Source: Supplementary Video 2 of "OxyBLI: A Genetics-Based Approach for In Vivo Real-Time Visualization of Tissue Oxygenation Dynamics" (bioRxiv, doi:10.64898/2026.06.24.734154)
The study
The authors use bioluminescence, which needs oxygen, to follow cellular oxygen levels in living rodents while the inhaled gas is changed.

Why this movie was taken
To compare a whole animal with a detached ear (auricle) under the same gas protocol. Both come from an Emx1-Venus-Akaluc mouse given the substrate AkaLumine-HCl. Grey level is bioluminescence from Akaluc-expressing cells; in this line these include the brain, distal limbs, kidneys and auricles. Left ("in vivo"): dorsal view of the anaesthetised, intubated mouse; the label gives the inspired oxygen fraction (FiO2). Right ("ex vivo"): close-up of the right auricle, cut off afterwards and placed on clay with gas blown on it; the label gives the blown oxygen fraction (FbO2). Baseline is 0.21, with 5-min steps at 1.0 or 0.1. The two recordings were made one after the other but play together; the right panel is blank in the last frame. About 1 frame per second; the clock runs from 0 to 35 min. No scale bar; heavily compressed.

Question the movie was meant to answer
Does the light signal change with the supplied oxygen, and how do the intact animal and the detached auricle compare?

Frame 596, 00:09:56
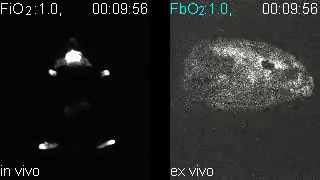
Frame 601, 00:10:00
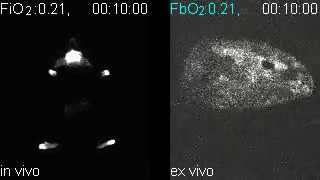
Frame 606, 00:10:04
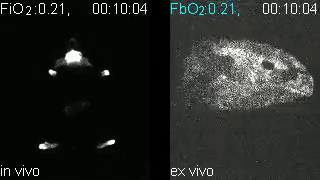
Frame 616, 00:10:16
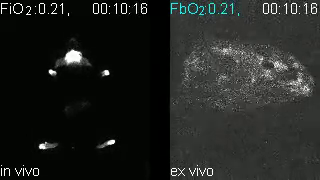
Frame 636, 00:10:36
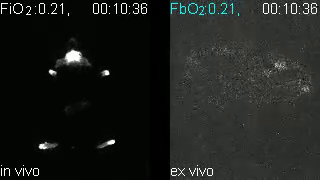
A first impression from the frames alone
The detached ear brightens for a few seconds when its oxygen is cut from 1.0 to air. Seen: emission rises about 40% by 10:08, then collapses; about a tenth at 25:04-25:08. The sign is opposite to what falling oxygen should do, and the middle and tip gain while the patches beside the dark spot barely change. Inference: a surge of leftover high-oxygen gas at valve switching is the simplest cause, which would mean the middle and tip are still oxygen-limited at 1.0. Alternatives are a change in flow, temperature or humidity acting on Akaluc, or a metabolic transient. The smaller second rise could mean gas access had already improved.

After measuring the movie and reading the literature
Detached ear flashes when pure oxygen is stopped
When the gas blown on a detached, light-emitting mouse ear is switched from pure oxygen to air, the ear brightens for about ten seconds before fading; the paper's own graphs show this spike at all 8 readable switches without comment, and it probably comes from gas delivery at the switch, although that was not tested directly.

The test that would decide the cause, a sham switch between two pure-oxygen lines with flow and surface oxygen logged, does not exist, so the cause below is inferred.

The detached ear has no blood supply, so its Akaluc light should follow oxygen from outside and only fall when oxygen is replaced by air. Instead it first rises. This is seen at 2 of 2 switches in the movie: about 41% at 10:08, and about 10% at 25:08. Two-frame means of +35% and +8.1% both exceed the largest of 66 plateau windows, 6.4%. Background is steady and clipping would hide a rise. The distal three quarters gain most, but the base gains 26% the first time, and the bright patches beside the dark spot gain 19% while partly clipped, so the first reader's regional contrast is somewhat overstated.

The authors' own plots show the spike at 8 of 8 readable switches, from four ears of two mouse lines. The passages read do not mention it. Most of their ear experiments are not plotted, so the claim stops at those eight.

The most telling comparison is Supplementary Fig. 3, on a different rig. Ears of the same CAG-Venus-Akaluc line make the same nominal switch, and 0 of 8 traces overshoot; several dip briefly instead. That favours the gas line over the tissue or the enzyme, though camera and gas mixing also differ. Timing agrees: light falls below plateau only about 11 s after the label, so the spike occurs while old oxygen may still be arriving.

Evidence against a simple surge must be stated. Upward steps in Supplementary Fig. 2 show no matching jump, so the disturbance must be peculiar to turning on air. In this movie a proportional rise at the dim switches cannot be excluded: +18%, +7% and -5%, with a null spread of 10 to 14%. The spatial pattern does not support one shared ceiling. A pause that warms the ear, or a metabolic rebound, therefore remains possible.

The best reading, at about 70%, is a delivery transient, as the first reader preferred. Its corollary, that the ear is still oxygen-limited at 1.0, agrees with the paper's report of no saturation. If delivery is the cause, the published curve implies an effective plateau near 0.84 rather than 1.0, a caution for titration rather than new biology. That the smaller second rise reflects better gas access is plausible but untested.

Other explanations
Flow, temperature or humidity acting directly on Akaluc (about 12%): this movie does not exclude a proportional rise at the dim switches (+18% at 0.21 to 1.0). Against a generic effect: no spike at the upward steps of Supp. Fig. 2, where signal is high enough to show one. A change special to the oxygen-to-air switch, such as a pause that lets the ear warm, remains open.
Tissue or metabolic transient on relief from hyperoxia (about 8%): fits 8 of 8 readable off-switches on one set-up and none at upward steps; against it, 0 of 8 Akaluc traces in Supp. Fig. 3 and a start before light responds to new gas.
Intrinsic Akaluc chemistry (about 3%): same counter-evidence.
Volatile anaesthetic clearing from the gas (about 2%): isoflurane lowers firefly luciferase light in cells; the Methods passages do not say the blown gas held any.
Compression, clipping or a mistimed label (about 5%): the spike is in the authors' count traces, so compression cannot create it; a mistimed label would change its timing only.

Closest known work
Nearest: the source preprint 10.64898/2026.06.24.734154 (opened), which plots the same spike without explanation. What is left as new is only the spatial pattern and a probable cause.
PMC3254645 (passages opened): volatile anaesthetics inhibit firefly luciferase in cells under flowing oxygen; 25 to 100% oxygen made no difference in cultured cells. Same: luciferase light under flowed gas. Differs: cells under medium, no off-transient.
PMC12221400 (passages opened): review of GeNL oxygen imaging in awake mouse brain. Differs: live brain, no blown gas.
PMC13751342 (title and opening only): air entrainment alters oxygen in open jet ventilation; a physical analogy.
PMC5755584 (title and opening only): gas-controlled luciferase recorder; not tested for this.
Nine searches gave no paper on luciferase tissue brightening when oxygen is withdrawn.

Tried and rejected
Shared background or gain change: flat. Compression or splice: clock labels continuous, spike in count traces. Saturation: works against a rise. Base dimming suspected by eye: the base rises 26%. In vivo counterpart: dim head signal shows no rise for about 16 s after 10:00 and 25:00.
Withdrawn on re-check: the claim from a check that a proportional rise is excluded at the other switches in this movie; with a matched null it is not. Also withdrawn: that the first peak equals the second plateau (70.4 and 71.4) as evidence of a common ceiling. The first gain does resemble the later plateau increase (r 0.60) and the second gain (r 0.72), but also the plateau itself (r 0.54), and not the earlier decline (r -0.21). Shorter off- than on-delay as proof of faster flow: set aside, since a steep response makes onsets look late.

